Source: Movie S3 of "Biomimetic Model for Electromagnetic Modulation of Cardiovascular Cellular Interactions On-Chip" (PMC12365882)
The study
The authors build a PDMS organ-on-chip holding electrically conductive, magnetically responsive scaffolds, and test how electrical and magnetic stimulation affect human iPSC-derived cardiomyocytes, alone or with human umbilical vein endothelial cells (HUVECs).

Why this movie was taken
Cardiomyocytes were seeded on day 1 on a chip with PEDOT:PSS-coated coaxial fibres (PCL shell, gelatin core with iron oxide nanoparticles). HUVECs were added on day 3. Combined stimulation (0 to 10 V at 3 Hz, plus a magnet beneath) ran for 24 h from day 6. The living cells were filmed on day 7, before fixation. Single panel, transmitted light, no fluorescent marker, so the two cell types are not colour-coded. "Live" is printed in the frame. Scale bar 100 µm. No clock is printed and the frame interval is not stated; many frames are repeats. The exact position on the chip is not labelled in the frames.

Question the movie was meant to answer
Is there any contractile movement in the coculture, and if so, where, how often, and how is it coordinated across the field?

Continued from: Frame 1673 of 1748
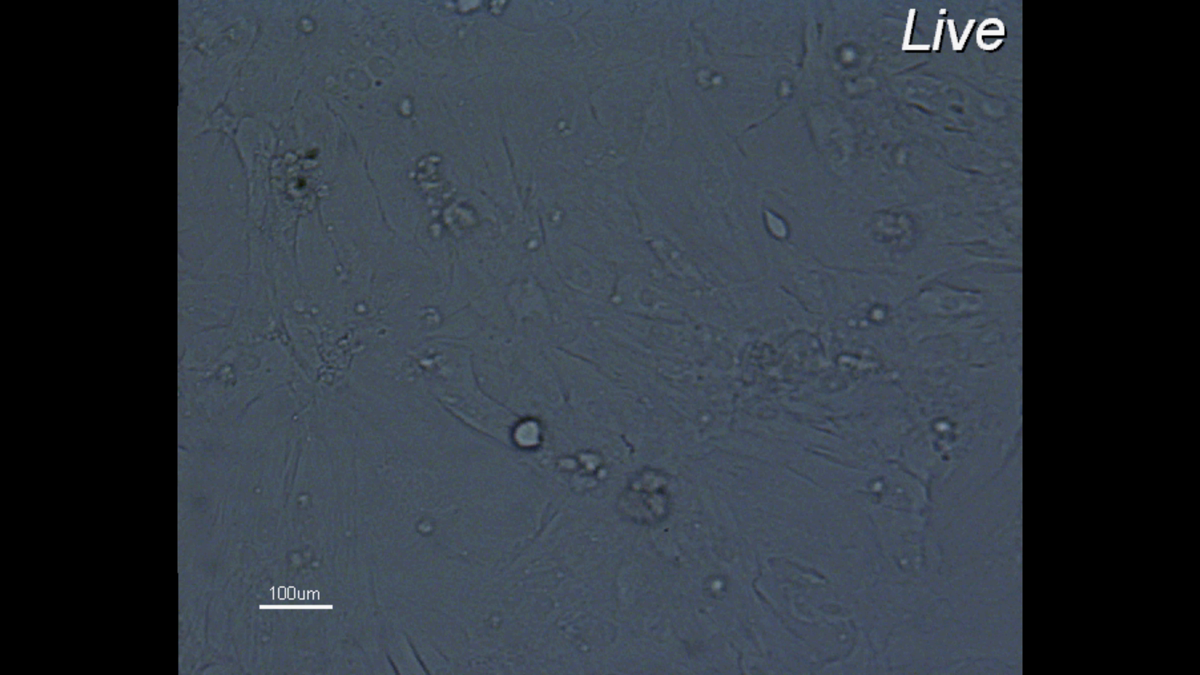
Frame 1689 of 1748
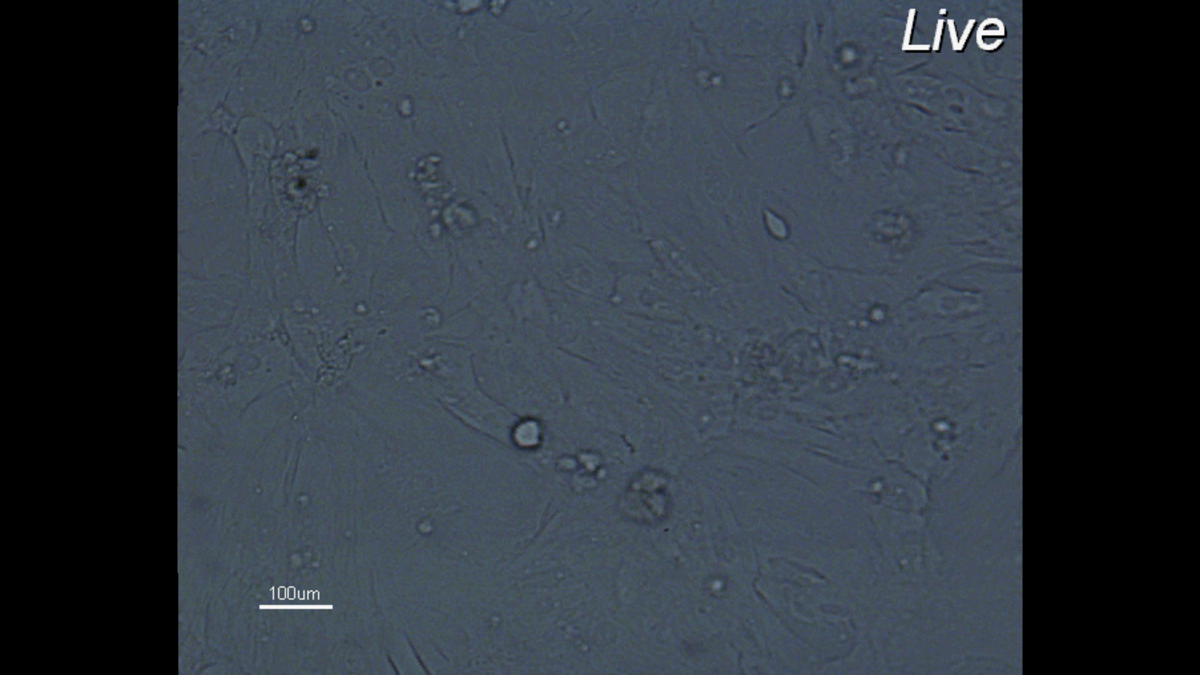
The coculture rests between beats. Landmarks on both sides of the layer hold their positions to within about half a micrometre, and the flat cell beyond the spindle-shaped body is faint, as it is in every resting phase. The softer lobe of the large granular patch and the slightly clearer flat cell on the opposite side show no displacement and are within what settling and focus can give.

The sarcomeres are long and the cells wait for the next depolarisation; the pause comes at the expected place, after relaxation and before the next contraction is due. The rounded granular cluster is the exception: it is no longer where it rested at the start but about 8 µm nearer the spindle-shaped body, while most neighbours have drifted by less than a micrometre. That slow creep, building up over many beats, is separate from the beating and is probably migration or weak attachment of the cluster.

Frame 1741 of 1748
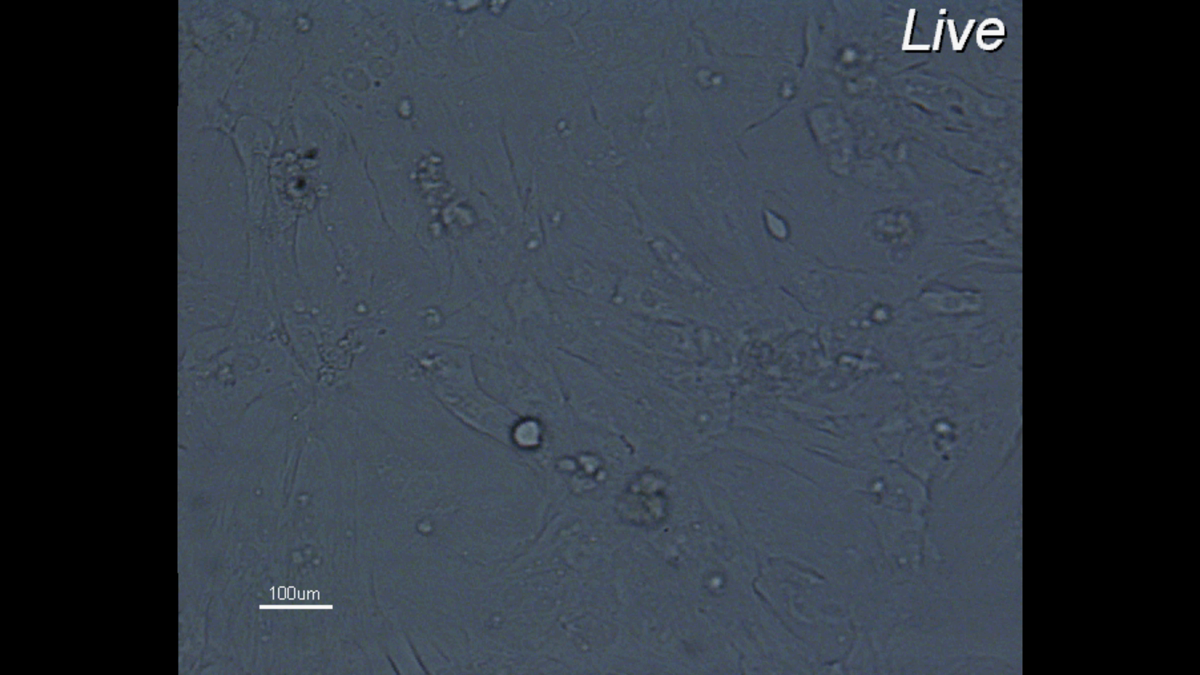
The coculture contracts once more, around frame 1714, and is at its peak at the end. The flat cell beyond the spindle-shaped body sharpens in one step and stays clear while its group holds the contraction. The round body above the large granular patch is carried more than 3 µm away from the middle of the layer, the small body above the flat cell moves nearly 3 µm, and the rounded cluster beside the bright round body moves 3–4 µm toward the flat cells beyond it. Release is not seen only because the interval ends before it is due.

Flat cells elsewhere, including the opposite side, gain detail at the same step because they contract or are stretched at the same time; round bodies there move in other directions, each toward its own centre. The spindle-shaped body stays put. The contraction is as strong as the early ones and follows the previous one at the usual spacing, so the rhythm is unchanged near the movie's end.

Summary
The coculture beats rhythmically from beginning to end. Fourteen contractions start near frames 58, 180, 310, 430, 568, 695, 826, 940, 1075, 1201, 1330, 1460, 1590 and 1714. In each, cells shorten quickly, hold, relax more slowly and rest. The flat cell beyond the spindle-shaped body is sharp when contracted and faint at rest, and neighbouring bodies are carried up to about 4 µm and return. Peak displacement stays constant, so there is no fatigue. The spindle-shaped body and bright round body hardly move and other landmarks move toward several different centres, which rules out stage shift and makes focus alone insufficient. Cardiomyocytes are the probable source, because endothelial cells lack sarcomeres, but no marker identifies them.

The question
Yes, there is contractile movement, in many parts of the field. At peak about two fifths of it is displaced by more than 1 µm. The main centres are the flat cell's group, the elongated cell, the border between the middle of the layer and the large granular patch, the flat cells beyond the rounded clusters, and the far corner of the opposite side.

A contraction comes every 127 frames on average (114–138, partly because the camera image updates only every 11 frames or so). The frame interval is unstated; if playback at 30 or 60 frames per second were real time, this would be about 14 or 28 beats per minute. A 3 Hz rhythm would need about 380 frames per second, so following of the earlier pacing rate is unlikely. Whether stimulation was on during filming is not stated.

Coordination is strong in time: all groups start within about one camera update, too coarse to show a wave or its direction. They do not pull in one direction, and relaxation is staggered. The authors' movie of cardiomyocytes before seeding also shows repeated whole-field contraction and relaxation.

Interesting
First, separate centres contract together although cells between them are stretched or almost still. Thin cardiomyocyte bridges may link them, or non-myocytes may pass current, as reported across scar in the heart (PMC4886689). The conductive substrate or a stimulus could also contribute. Confidence is low. Calcium imaging with stimulation off, a gap-junction blocker, and troponin, CD31 and connexin 43 staining of the same field would test this.

Second, contraction lasts about 52 frames in the far corner of the opposite side but about 65 near the elongated cell, and some bodies recoil past rest. Groups may differ in action potential or calcium removal, or be tugged by neighbours still contracting. Confidence is moderate that the difference is real, low for the cause. Faster recording of voltage and calcium would separate these.

Third, the rounded granular cluster creeps about 8 µm toward the spindle-shaped body over the movie while most neighbours drift less than 1 µm. It is probably loosely attached or migrating. Longer recording and viability staining would tell.

Fourth, a granular cluster on the opposite side holds dark inclusions throughout: debris, or iron oxide released from fibres. This is a guess; Prussian blue staining would distinguish these.

